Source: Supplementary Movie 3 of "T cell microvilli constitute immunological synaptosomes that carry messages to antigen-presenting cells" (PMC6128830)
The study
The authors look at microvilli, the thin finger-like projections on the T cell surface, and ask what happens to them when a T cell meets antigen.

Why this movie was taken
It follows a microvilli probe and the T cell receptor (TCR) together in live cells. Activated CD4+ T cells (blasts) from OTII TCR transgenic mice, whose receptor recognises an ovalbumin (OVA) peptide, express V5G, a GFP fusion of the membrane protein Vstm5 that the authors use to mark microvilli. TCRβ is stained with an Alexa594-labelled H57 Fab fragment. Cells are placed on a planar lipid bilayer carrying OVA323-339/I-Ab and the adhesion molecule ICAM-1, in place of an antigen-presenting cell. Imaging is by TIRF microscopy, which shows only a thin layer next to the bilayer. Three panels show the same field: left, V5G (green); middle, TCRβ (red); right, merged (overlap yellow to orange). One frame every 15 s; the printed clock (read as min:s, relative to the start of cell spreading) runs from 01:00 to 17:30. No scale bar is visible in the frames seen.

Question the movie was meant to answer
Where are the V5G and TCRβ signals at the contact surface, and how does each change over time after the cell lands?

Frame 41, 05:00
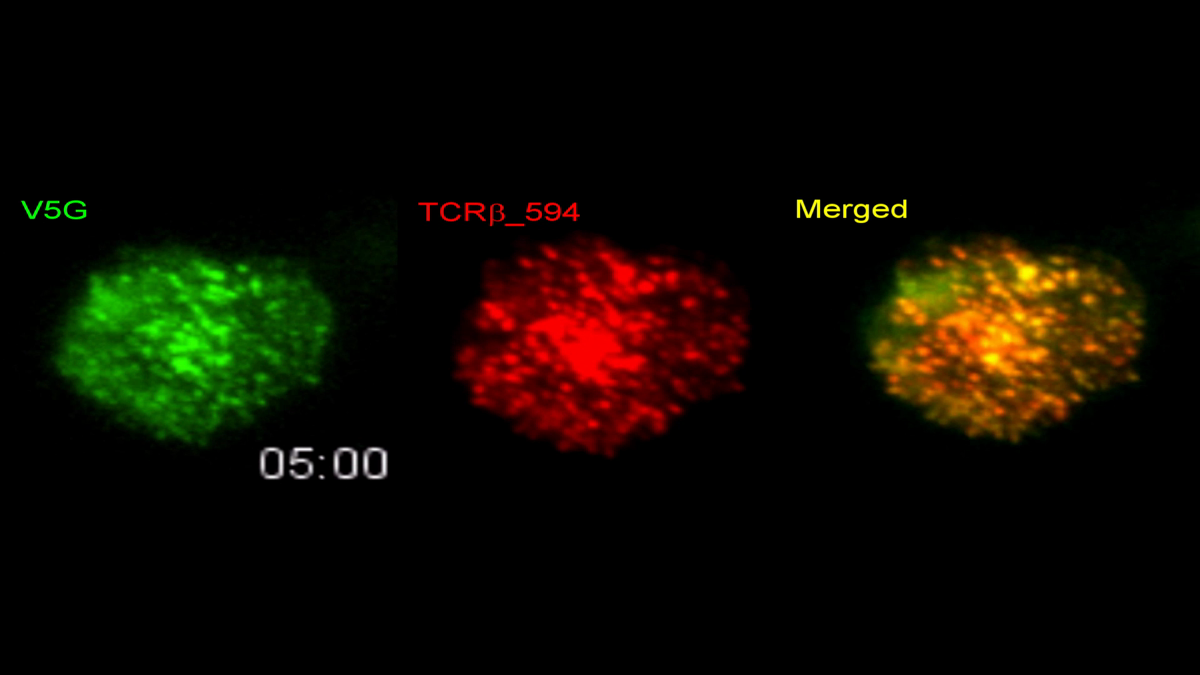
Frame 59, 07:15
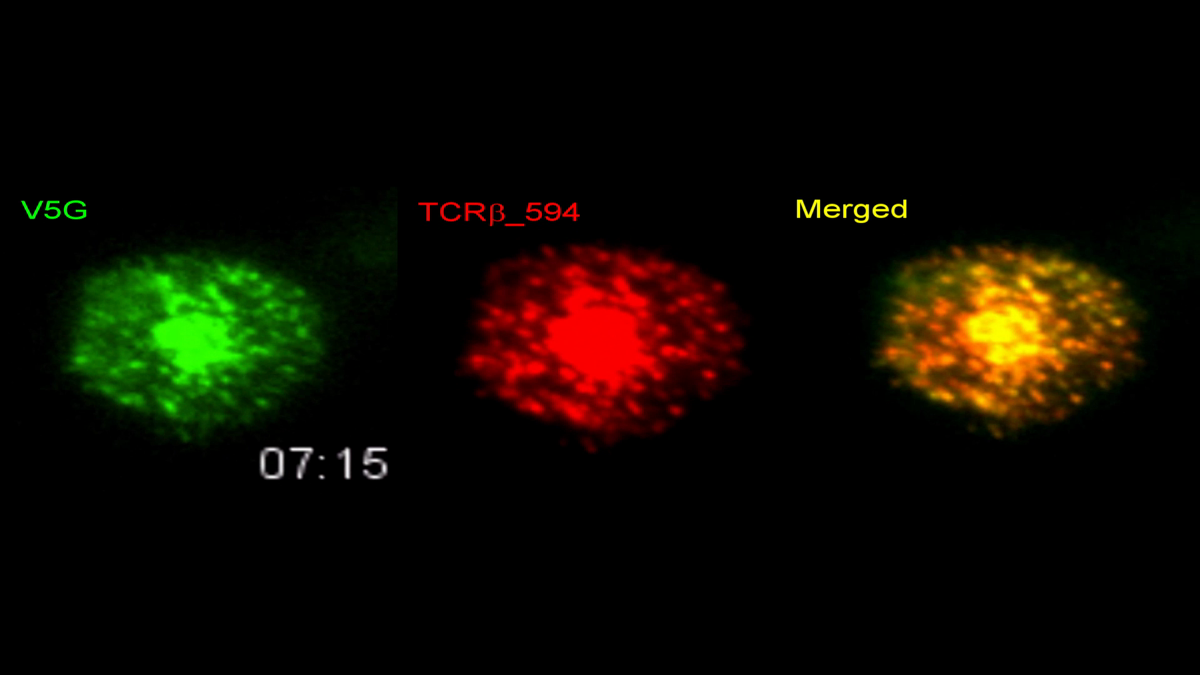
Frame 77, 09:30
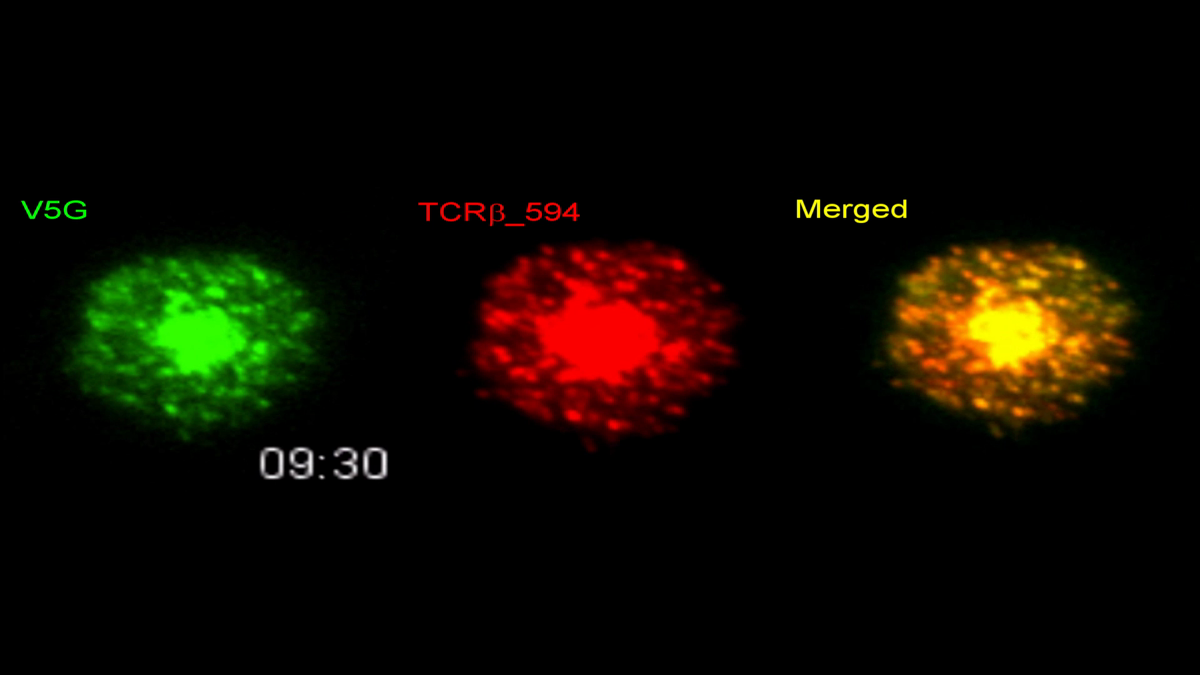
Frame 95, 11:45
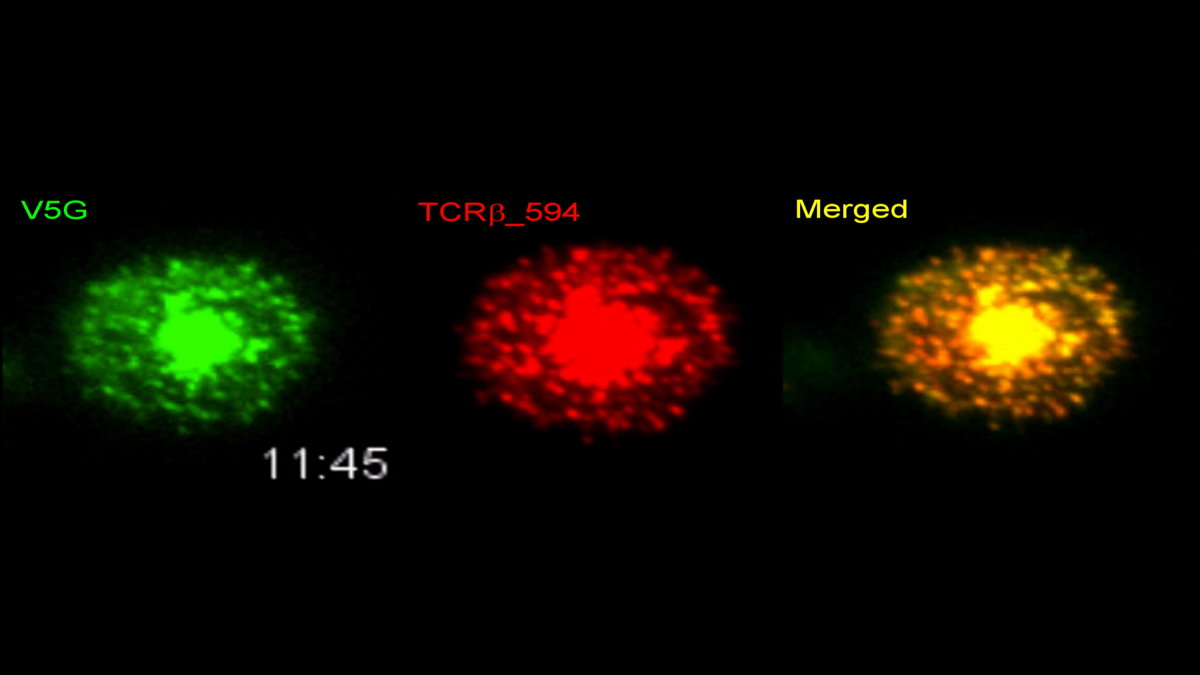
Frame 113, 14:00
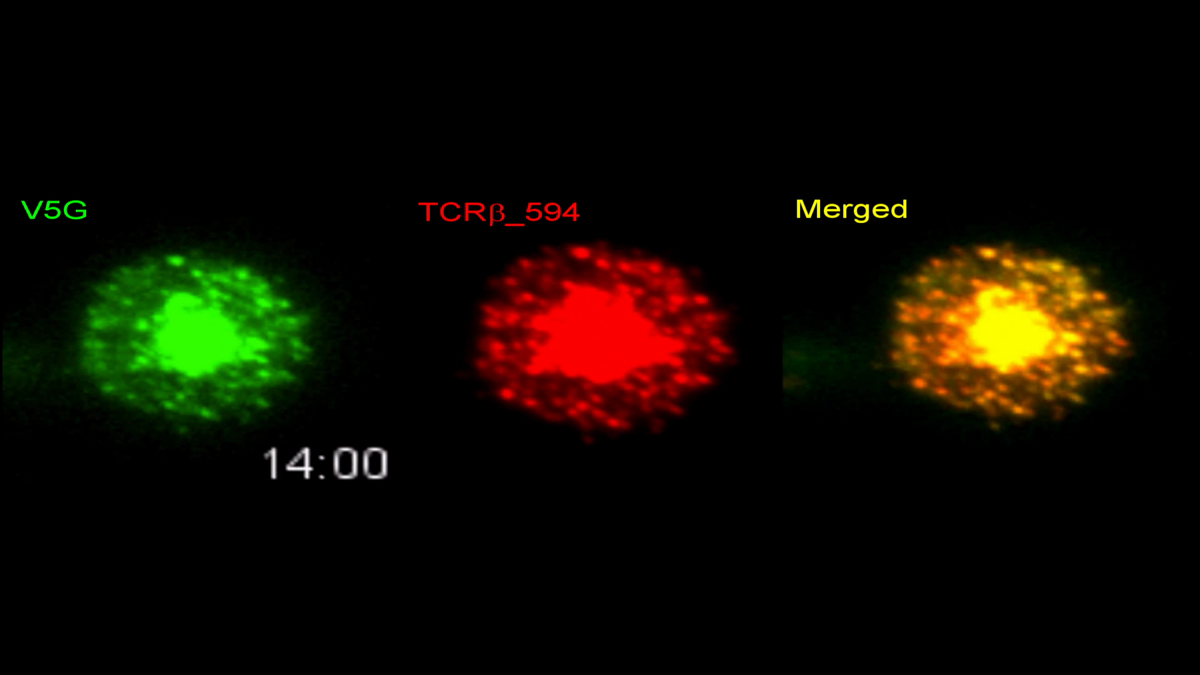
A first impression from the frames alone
A small double-labelled spot stays put at or beyond the edge while the cell draws in. Seen: from about 07:00 a small TCRβ spot, orange in the merge, sits at or just outside the lower margin. It stays at nearly the same place through about 10:15. A faint spot remains near there until about 14:00, though I am less sure it is the same one. Meanwhile the footprint has contracted and neighbouring puncta move inward or lie inside the margin. Inference: this could be a tip held by bound peptide-MHC at the end of a retraction fibre or microvillus, or a membrane fragment already left on the bilayer. It is the only place where membrane carrying both markers might be parting from the cell body. Release at the centre cannot be judged here because the core is saturated. The contact sheets do not show whether a thin tether remains.

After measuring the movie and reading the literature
T cell edge finger stays, later pulled inward
In one T cell on an artificial membrane, one short finger carrying the antigen receptor and a microvillus marker stayed put for about four and a half minutes after the nearby cell edge had drawn back, then its end moved in by about half a micrometre with both labels kept and nothing visible left behind, so it was probably still attached rather than shed.

This rests on one spot in one cell. Whether it is joined to the cell could not be tested directly, since no cytosolic, actin or bleaching data exist, and no tether is resolved. What holds it could not be tested either.

The first reader saw a small double-labelled spot at the lower margin that stayed put while the T cell drew in, and offered a held tip or a membrane fragment. The spot is there. The site was dark before the cell covered it. By about 07:00 the neighbouring margin had withdrawn roughly 2 µm, by my scale, leaving a short rod about 0.9-1.3 µm beyond the smoothed edge. Its tip hardly moved from 06:30 to 10:45. But most of the retraction came before the stated frames, after which the margin was nearly still too, and other margin puncta were just as stationary. Only its reach beyond the margin stands out.

At about 11:00 the end moved inward by about half a micrometre and the structure became round. Signal at the old tip fell to background in both channels. It then stayed, dimming from about 15:00. A bright punctum just inside during the step leaves identity probable, not proven.

The authors told reviewers that V5G fades after separation. I tested this in their kinapse movie: 14 of 14 measurable late TCR spots had a V5G to TCR ratio of 0.27 or less, and five had begun at 0.6 or more. One gave unreliable values when very dim, and display gains differ between movies, so only change within a movie is compared. The edge spot showed no such fall: 0.49-0.59 before the step and 0.52-0.63 after, beside 0.52-0.59 in neighbouring puncta. An earlier apparent rise was background. Kept V5G and inward movement without residue favour an attached process, at about 75%. A detached fragment is unlikely, and two successive objects remain possible. Binding by peptide-MHC is inference; ICAM-1 adhesion would look the same.

The paper does not mention this spot, though Fig. 3a shows an unmarked projection there. It already says that some microvilli remain at the outermost edge of mature T cells and shows TCR-tipped fibres releasing particles in kinapses. The nearest later paper follows fragmentation behind migrating cells. What is left as new is one time course in a stable synapse: an edge tip held, then apparently recovered rather than shed. That is a small addition to a known structure.

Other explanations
1. Fragment already detached before f89: about 10%. For: stillness, slow TCR fading, dim gap. Against: ratio does not fall although it fell in Movie 4 separation; end moves inward with no residue. 2. Two objects, the rod lost or absorbed at f89-91 and a new edge punctum 0.5 µm inward: about 13%. For: bright punctum at f85-89, changed shape, x shift about 3 px. Against: continuous presence and both labels. It would leave the hold before 10:45 intact but remove the inward recovery. 3. Fixed particle or dirt: under 2%; site dark before landing. 4. Misregistration, compression or duplicated frames: under 2%; seen in red panel and both merged channels, registered locally within 1 px. 5. Part of the margin dipping in and out of the TIRF layer: can explain the gap and part of the step; not excluded, compatible with attachment.

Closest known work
Nearest: PMC6128830 itself (opened, passages and figures): same cells, probes and bilayer, edge microvilli that persist and TCR-tipped fibres that release particles. Left as new: only the time course of one edge tip in a stable synapse that keeps its labels and moves inward. PMC10205730 (opened, passages): V5G+ protrusions fragment at the rear of migrating OTII cells on the same bilayer; kinapse and release, not a stable synapse. PMC12318239 (opened, passages): V5G and TCRζ at tips during maturation and contraction on anti-CD3/CD28; different surface. PMC6682677 (opened, passages): review stating some microvilli remain on the outermost edge. PMC6748831 (opened, passages): TCR-positive ectosomes left by kinapses; central vesicles. PMC12936205 (opened, passages): outward-moving TCR microclusters; relevant to the bright punctum only. PMC5821895 and PMC8222282: search openings only, not opened.

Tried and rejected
Overlay of red panel and merged green suggested TCR at the tip and V5G at the base; rejected, the panels have different magnification. Pre-existing particle rejected by kymograph. The post-step tracker missed the shifted spot; corrected in a check. The raw ratio rise after the step was withdrawn after background subtraction. The margin-excess run near 15 degrees is attributed to edge or panel overlap. Integrated intensity below a fixed line drops after f89 because the spot crosses the line; not used. Uniqueness of stationarity rejected. The simple tracker can swap neighbours, so population speeds were not used. Central release cannot be judged: the core is saturated in red.

